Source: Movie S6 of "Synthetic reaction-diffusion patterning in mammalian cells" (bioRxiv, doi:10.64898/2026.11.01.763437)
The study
The authors engineer cultured mammalian cells (lines derived from AD-293, a HEK293 derivative, or U2OS; which one is used here is not stated) with synthetic cell-cell signalling circuits, and film reporter activity in confluent monolayers.

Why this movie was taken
It follows one monoclonal line carrying Circuit 2. By design, the contact-dependent receptor SNIPR drives production of its own ligand, EGFRvIII, and of secreted BMP4; BMP4 drives a microRNA that represses EGFRvIII. Red is mCherry (UAS), reporting SNIPR activity; green is mCitrine (BRE), reporting BMP4 signalling; overlap looks yellow. Both reporters are fused to histone H2B and so mark nuclei, and are stabilised by TMP added at the start. Palbociclib limits cell division. One merged panel, a tiled field at the well centre, an image every 1.5 h up to 60 h; the first usable frame is labelled 18 h. Fixed intensity range per channel. Scale bar 500 µm.

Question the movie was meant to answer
How does the activity of each reporter change over time and across the field, and how do the two relate in space?

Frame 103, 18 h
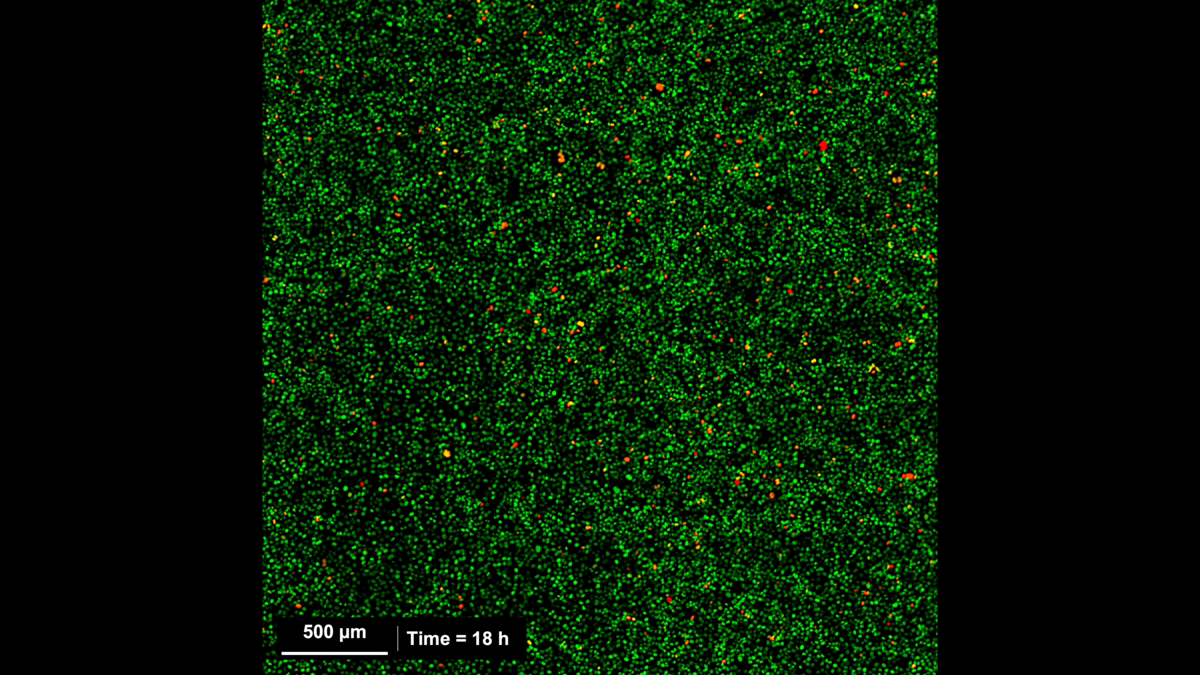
This monolayer is built from genetically identical cells that should both excite and restrain one another. Where neighbours touch, SNIPR on one cell binds EGFRvIII on the next and drives more EGFRvIII, so activity can relay from cell to cell; the same activation releases BMP4, which diffuses and induces the microRNA that silences EGFRvIII. Contact-limited activation paired with a diffusible, delayed inhibitor could give spreading fronts, pulses or confined patches, and the movie tests which emerges. Because TMP stabilises the H2B reporters and palbociclib limits their dilution by division, each nucleus probably reports accumulated signalling, and brightness may lag behind a shutdown.

By 18 h the positive loop has ignited only about 4% of nuclei. mCherry first appears in scattered cells at about 6 to 7.5 h and still marks mostly single cells or tiny groups, with no expanding patch around them. They may be chance ignitions from leaky ligand expression, although some of the larger, brightest ones could be rounded or dying cells. mCitrine, by contrast, rises in nearly all nuclei within 4.5 h of the start, when hardly any cell shows mCherry. This baseline is therefore unlikely to be BMP4 released by SNIPR-active cells, unless their mCherry was still too weak to display; leaky secretion, BMP in serum or basal promoter activity remain. Most mCherry-positive nuclei also carry mCitrine, so the two states can coexist in one cell.

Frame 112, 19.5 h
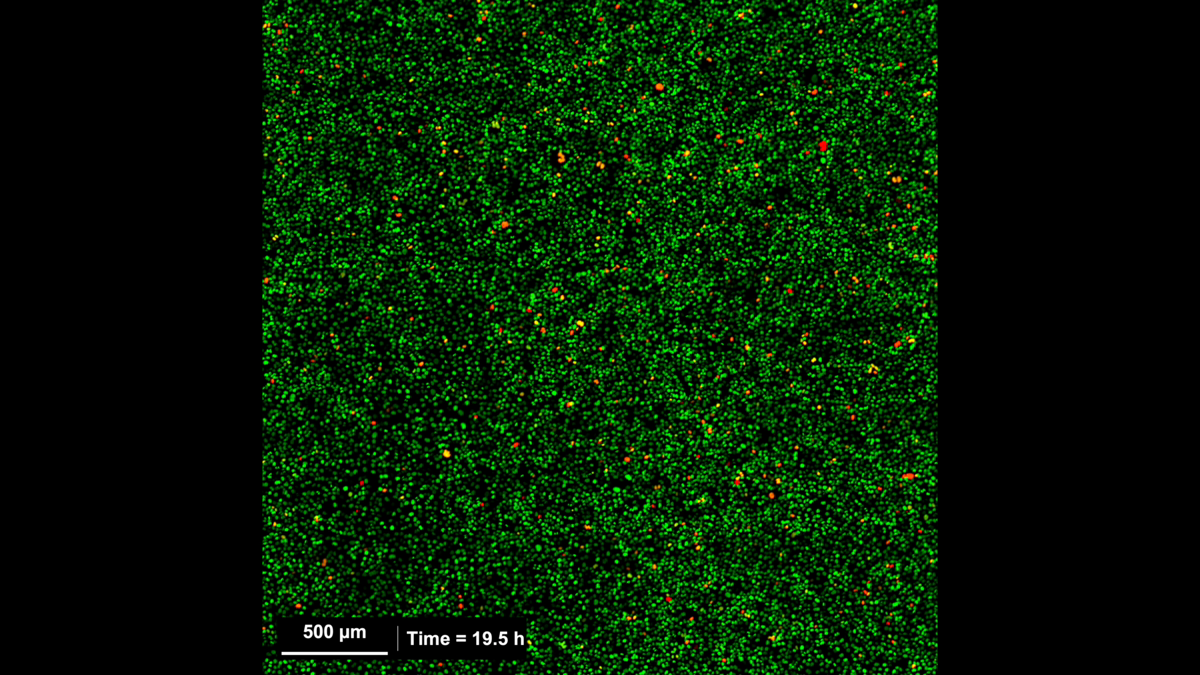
Both arms of the circuit are still rising at 19.5 h. About 10% more nuclei carry visible mCherry than at 18 h, while the cells that were already positive persist; the additions lie scattered, and no rim of newly positive neighbours has formed. The BMP reporter brightens by about 6%, equally in brighter and dimmer parts of the tissue, as expected if a stabilised reporter integrates a BMP input shared by the whole monolayer.

The nuclei shift by only about 5 µm, so the mCherry-positive cells have kept much the same neighbours. Lack of a rim is therefore unlikely to come from cells drifting out of contact. Either too little EGFRvIII is on their surface to trigger the next cell, perhaps because the BMP-induced microRNA is already limiting it, or the relay is simply slow. Each step needs receptor cleavage, transcription, translation and fluorophore maturation, which usually takes hours, so one 1.5 h interval cannot separate these. Persistent mCherry in a given cell does not prove ongoing SNIPR signalling either, since a stabilised H2B fusion would persist after the receptor fell silent.

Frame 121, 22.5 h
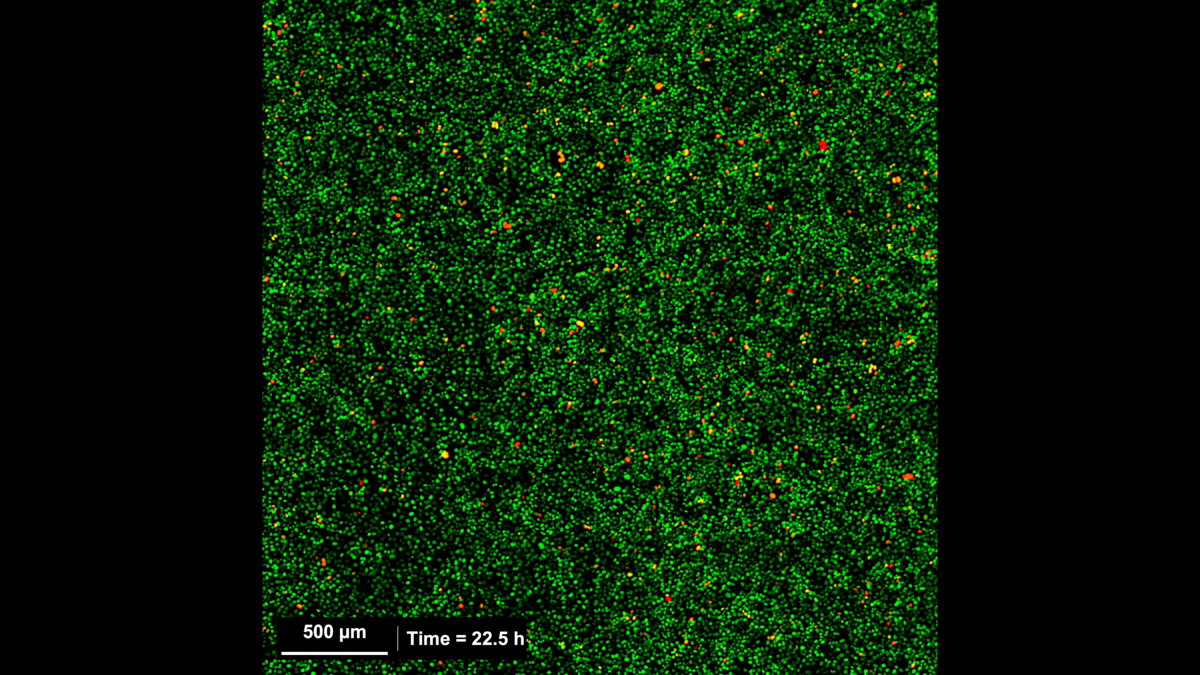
SNIPR activation keeps adding cells one by one. By 22.5 h about a fifth more nuclei carry mCherry than at 19.5 h, mostly as isolated cells away from the older ones, and no ring forms. One large cell in the upper part of the field, strong in mCitrine and only faint in mCherry at 18 h, becomes strongly positive for both. Such scattered gains fit independent, leaky activation better than a front, though rounding cells could also brighten this way.

The BMP reporter rises by about 9% across the tissue, and a first local excess appears around the bright upper-right mCherry group: nuclei within about 50 µm gain roughly 20%, against 7% for nuclei more than 120 µm away. That group has carried mCherry since about 6 h, so its secreted BMP4 may now be adding to the shared baseline.

With 4.5 h covered, a fast relay looks unlikely, but a slow one remains possible. Inhibition already holding EGFRvIII below the ignition threshold is another possibility; the rising mCitrine is compatible with it but does not show that the microRNA is acting.

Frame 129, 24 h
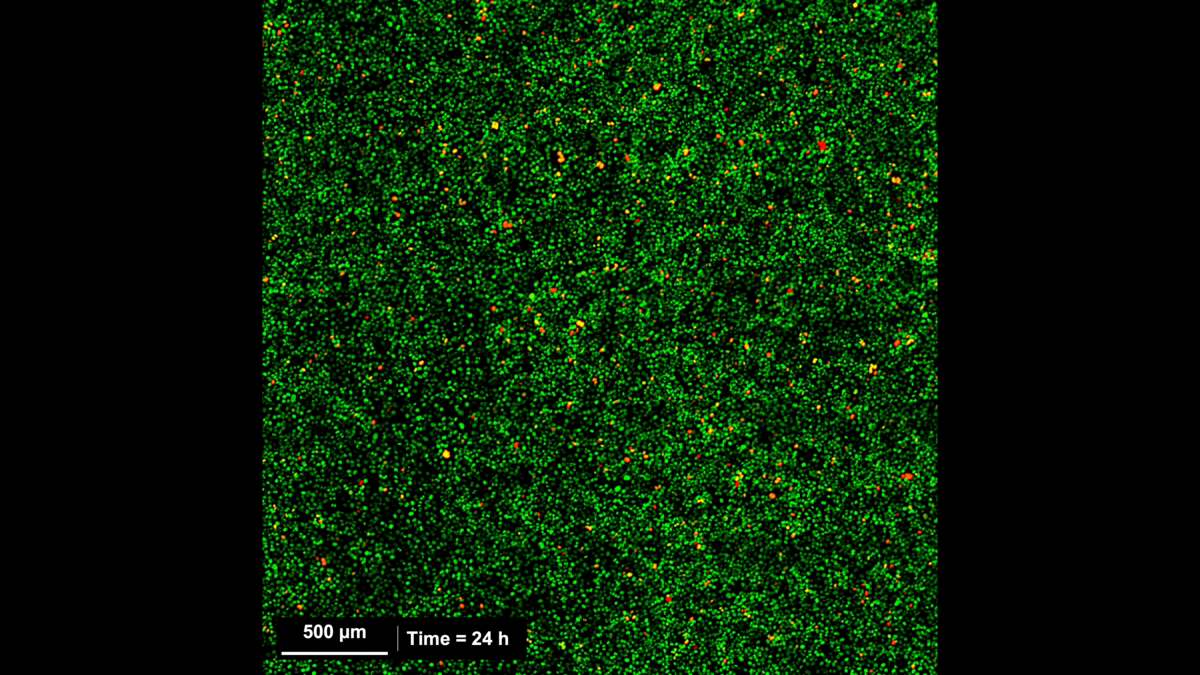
The circuit goes on accumulating activity at 24 h: about 9% more nuclei carry mCherry than at 22.5 h, and since 18 h their number has grown by some 40%. There is still no front, but recruitment is not absent. Around mCherry-positive cells that stood alone at 18 h, nuclei in apparent contact, within about 28 µm, have switched on in roughly 6% of cases, against about 1% of nuclei far from any positive cell. Beyond that contact distance the excess shrinks. This is what a weak relay between touching cells would give, although only a dozen neighbours are involved and an occasional division could add a few. Most new positive cells still arise elsewhere.

The BMP reporter rises about 4% in this step and about 20% since 18 h. With TMP protecting H2B-mCitrine and palbociclib limiting dilution, that rise implies ongoing production, unless the reporter is still recovering from its TMP-free state. The nuclei bordering the upper-right mCherry group are now about 1.7 times as bright as those 120 to 200 µm away, so this group probably feeds them BMP4. None of this shows whether BMP-driven microRNA is limiting the relay.

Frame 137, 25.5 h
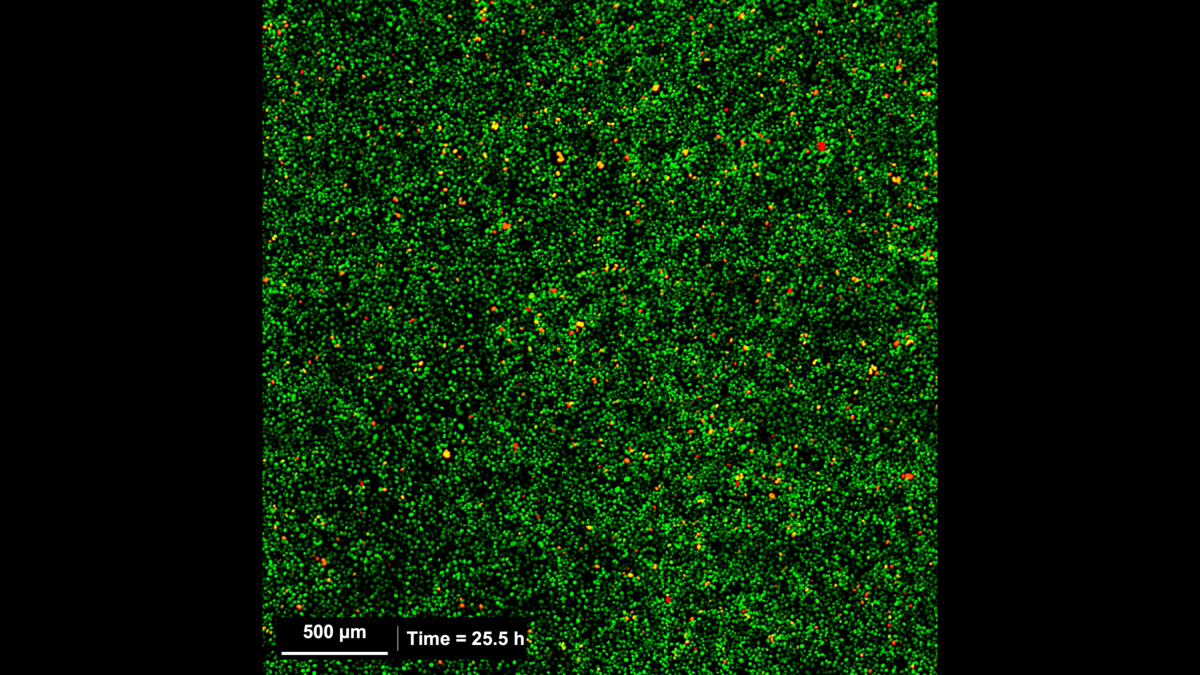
Both reporters rise a little further between 24 and 25.5 h: about 11% more nuclei carry mCherry, and mCitrine gains about 3% across the tissue. The additions are dispersed, and established positive cells keep their mCherry.

The most strongly mCherry-positive group, in the upper right of the tissue, separates the two signals. Nuclei within about 50 µm of it are nearly twice as bright in mCitrine as those farther off, so these cells are probably alive and releasing BMP4, yet almost none of the surrounding nuclei has gained mCherry. If its SNIPR were driving EGFRvIII strongly, these cells should be among the best senders by contact. Perhaps their ligand is being silenced after transcription, which would leave the UAS reporter bright, or the surface ligand is too weak to ignite a neighbour.

The isolation of many positive cells also raises the question of what activated them. In published work SNIPRs stay inactive without ligand and respond strongly to membrane-bound ligand [PMC11839477], so a lone positive cell probably reflects leaky ligand on an adjacent mCherry-negative cell, though ligand in the same cell, ligand-independent cleavage or UAS leak are possible.

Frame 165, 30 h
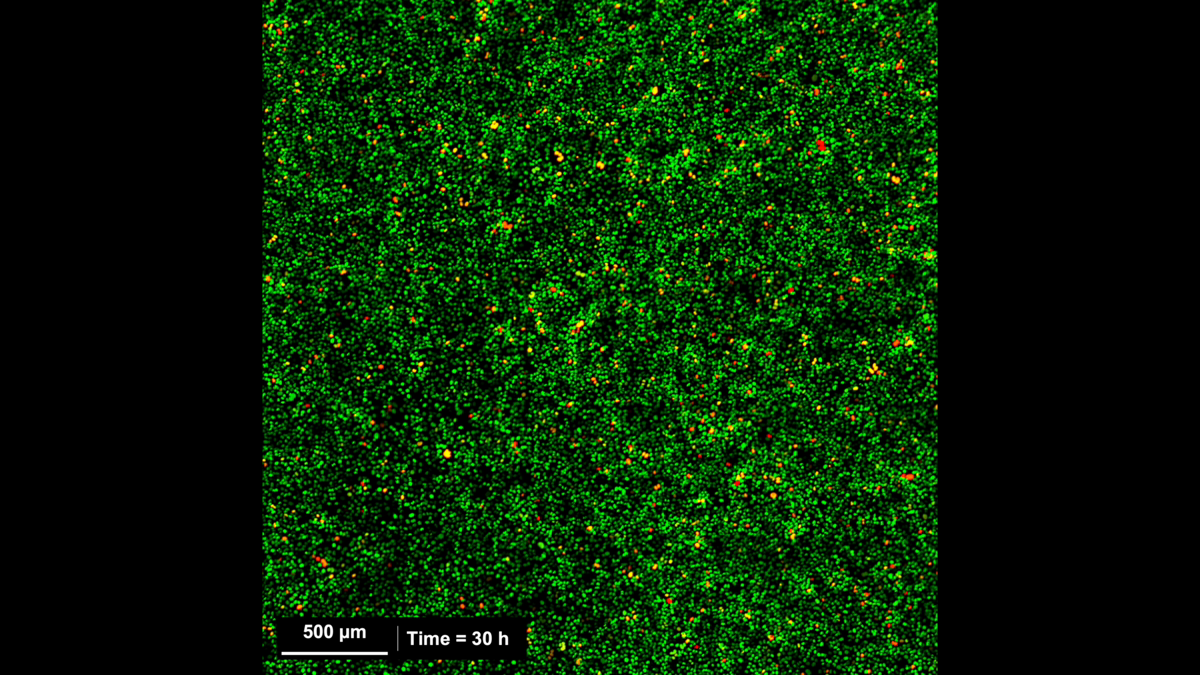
SNIPR activity has spread through the monolayer by adding dispersed cells, not by a front. At 30 h about a quarter more nuclei carry mCherry than at 25.5 h, and about twice as many as at 18 h, some 7 to 8% of the total. A few new positives appear beside an established one, and a compact mCherry-rich group of a few cells stands out in the lower left, but no ring of recruits forms around the older bright groups. Since 18 h, nuclei touching a lone positive cell have switched on about two to four times as often as nuclei far from one, so slow relay probably contributes alongside independent activation.

The cells also shift locally. A compact double-positive group near the centre stretches into a short streak, and gaps between patches of nuclei change shape, so some contacts are probably being remade.

The BMP reporter rises by about 6%, and its local structure strengthens: nuclei bordering the upper-right group are nearly twice as bright as those 120 µm or more away, and a brighter band follows the central streak. BMP4 thus seems to act near its sources on top of the shared baseline. Whether it represses the relay, or ligand expression is simply weak, is unresolved.

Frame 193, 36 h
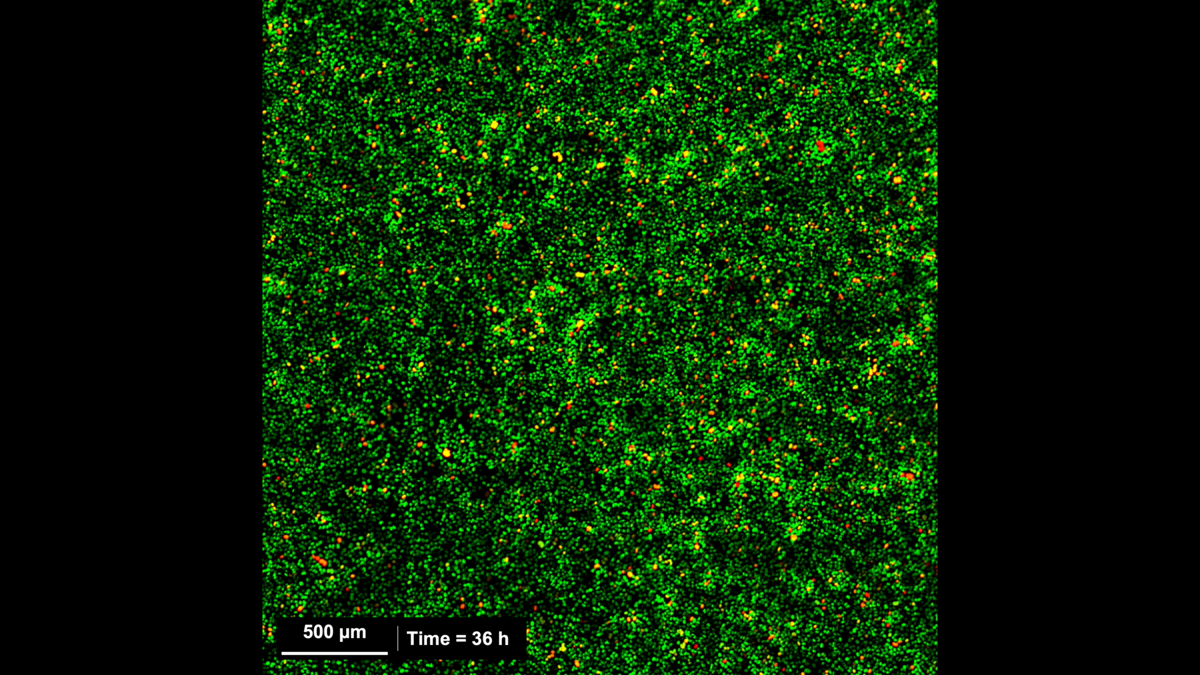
The BMP arm is gaining spatial structure, while SNIPR activation keeps growing without a front. By 36 h mCitrine is stronger in loose patches of nuclei around many mCherry-positive cells, including the bright upper-right group, whose halo now reaches roughly 75 to 100 µm from its centre, and clusters in the lower right. The lower-left mCherry group, still without a halo at 30 h, begins to show one. Nuclei between patches look comparatively dim. The change is gradual, as expected for slow reporter accumulation.

These active cells are therefore probably secreting BMP4 that neighbours capture within several cell diameters. Crowding could contribute, since nuclei shift and pack unevenly, and not every mCherry-positive cell has a halo.

Meanwhile the number of mCherry-positive nuclei has risen by almost 40% since 30 h, to about one in ten. Most halo cells nevertheless remain mCherry-negative, including nearly all of the ring around the upper-right group, so BMP signalling apparently reaches farther than SNIPR activation. That fits inhibition outrunning the relay, but a secreted ligand would reach farther anyway, and microRNA action remains unseen.

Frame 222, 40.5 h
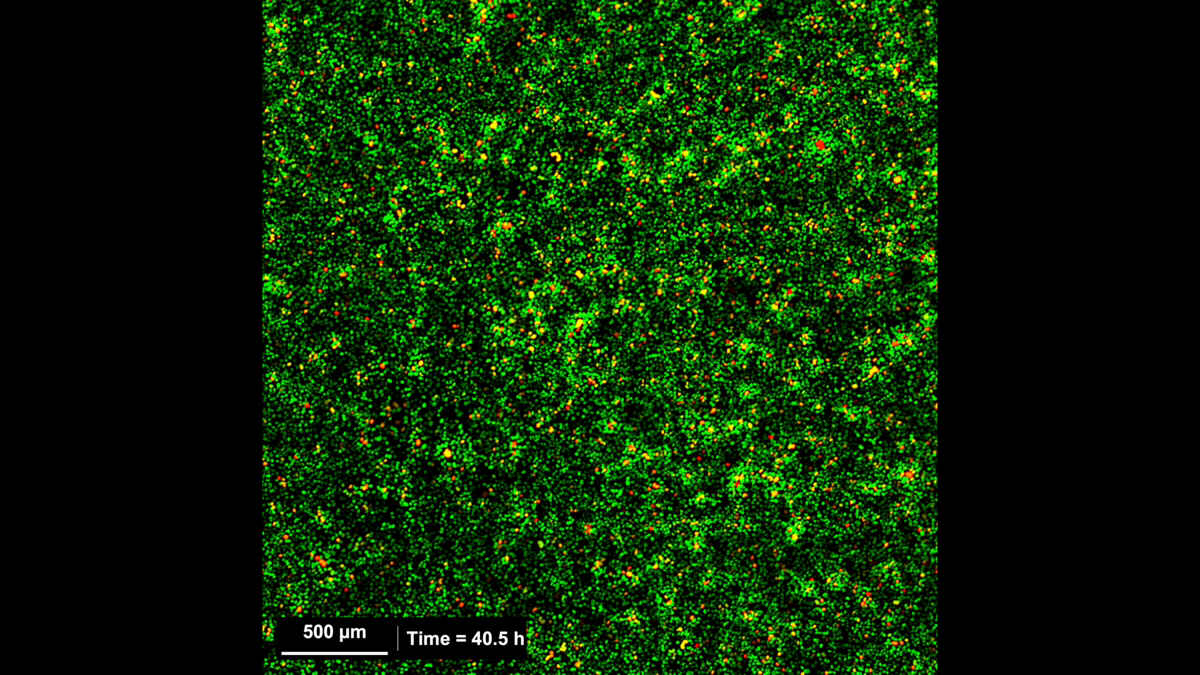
The BMP response is deepening in place rather than travelling. Between 36 and 40.5 h the mCitrine-rich patches gain about 6%, clearest in the oblique band of nuclei left of the bright upper-right mCherry group and in the lower-right clusters, while their outlines barely move and the nuclei between them hardly change. Such fixed patches fit steady local sources whose BMP4 is captured or diluted within several cell diameters, with the stabilised reporter integrating the difference. Between patches, new production must now be weak or matched by reporter loss.

SNIPR activation grows over the same interval: about a quarter more nuclei carry mCherry, many of them mCitrine-positive and within the patches, but still without a front. At patch scale, the two activities coincide rather than exclude each other. BMP could be limiting EGFRvIII enough to slow the relay without preventing activation; persistent H2B-mCherry would also hide any shutdown, and local crowding may exaggerate the patches.

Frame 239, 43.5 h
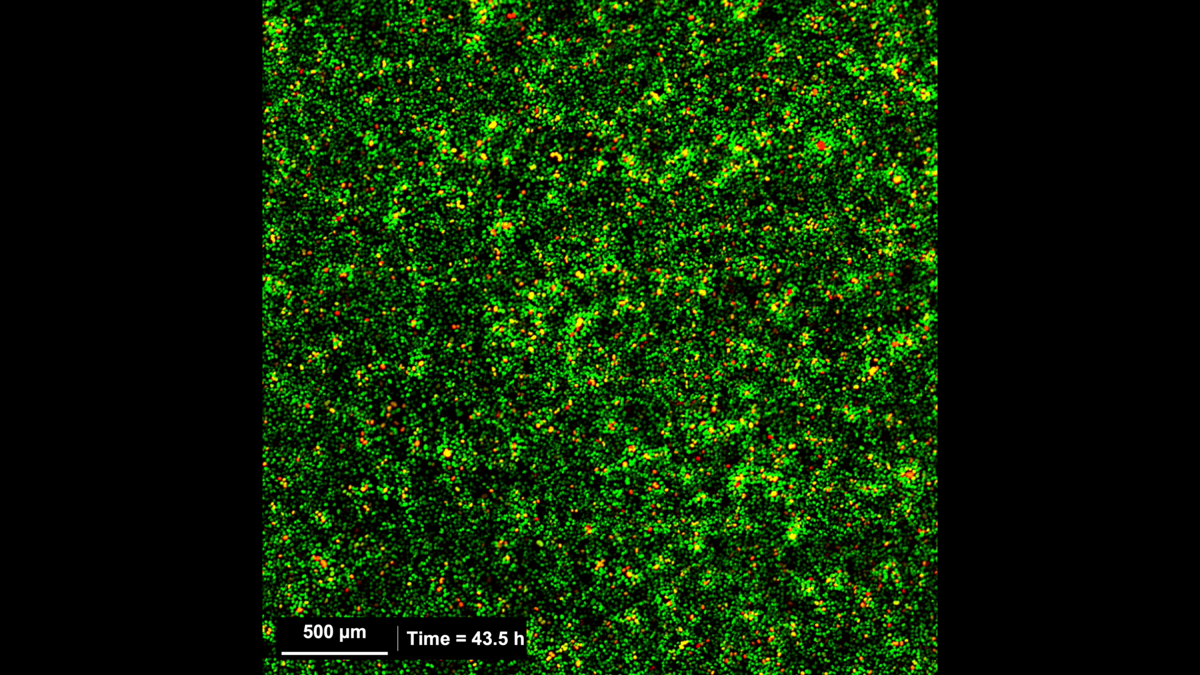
The BMP response keeps building around fixed sources while SNIPR activation adds cells across the tissue. Between 40.5 and 43.5 h mCitrine rises about 4% in the established patches and not at all between them, and about 18% more nuclei carry mCherry. The halo around the bright upper-right mCherry group becomes a fuller ring, and a similar rosette sharpens around mCherry-positive cells near the lower right edge. Neither halo clearly widens over these 3 h, as expected if secreted BMP4 has reached a roughly steady profile and the stabilised reporter is integrating it.

The upper-right core is informative: its cells have strong mCherry but little mCitrine, although their neighbours respond. If these cells are alive, they probably secrete BMP4 yet respond to it poorly, so weak microRNA induction may let them keep EGFRvIII and sustain each other's SNIPR, while the responding ring is restrained. Dense or dying cells could also look this way. Many other mCherry-positive nuclei carry both reporters, so this arrangement is not general across the monolayer.

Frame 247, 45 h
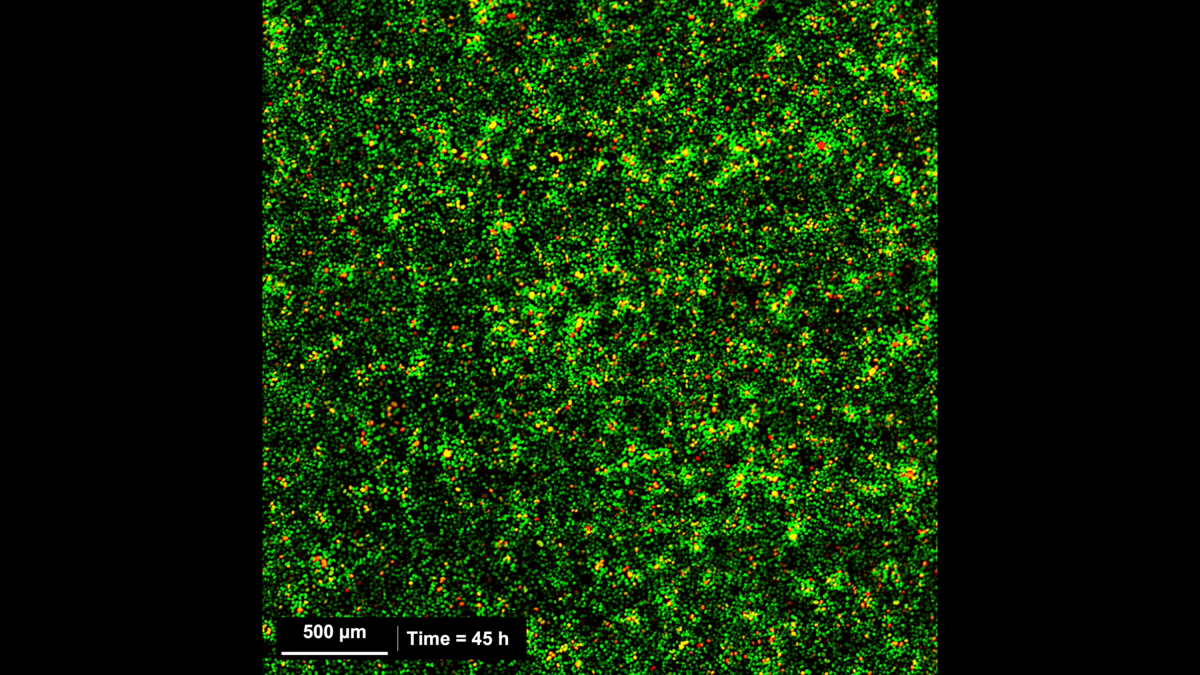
The circuit changes slowly but measurably between 43.5 and 45 h: about 9% more nuclei carry mCherry, the mCitrine-rich patches gain about 2% within unchanged outlines, and the tissue between them loses about 1%. No front appears. BMP signalling therefore continues mainly where it is already strong, while elsewhere reporter production no longer exceeds loss.

The stable sources do sharpen one comparison. The mCherry-rich streak near the centre and the core of the lower-right rosette both include cells carrying mCitrine, and both sit among BMP-responding neighbours, much like the mCitrine-poor upper-right core. Poor BMP response is therefore not needed for a cell group to sit at the centre of a halo, which weakens my 43.5 h idea that it explains sustained activity. Perhaps microRNA induction trims EGFRvIII in these cells without abolishing it, or H2B-mCherry outlasts SNIPR signalling; these reporters cannot distinguish the two.

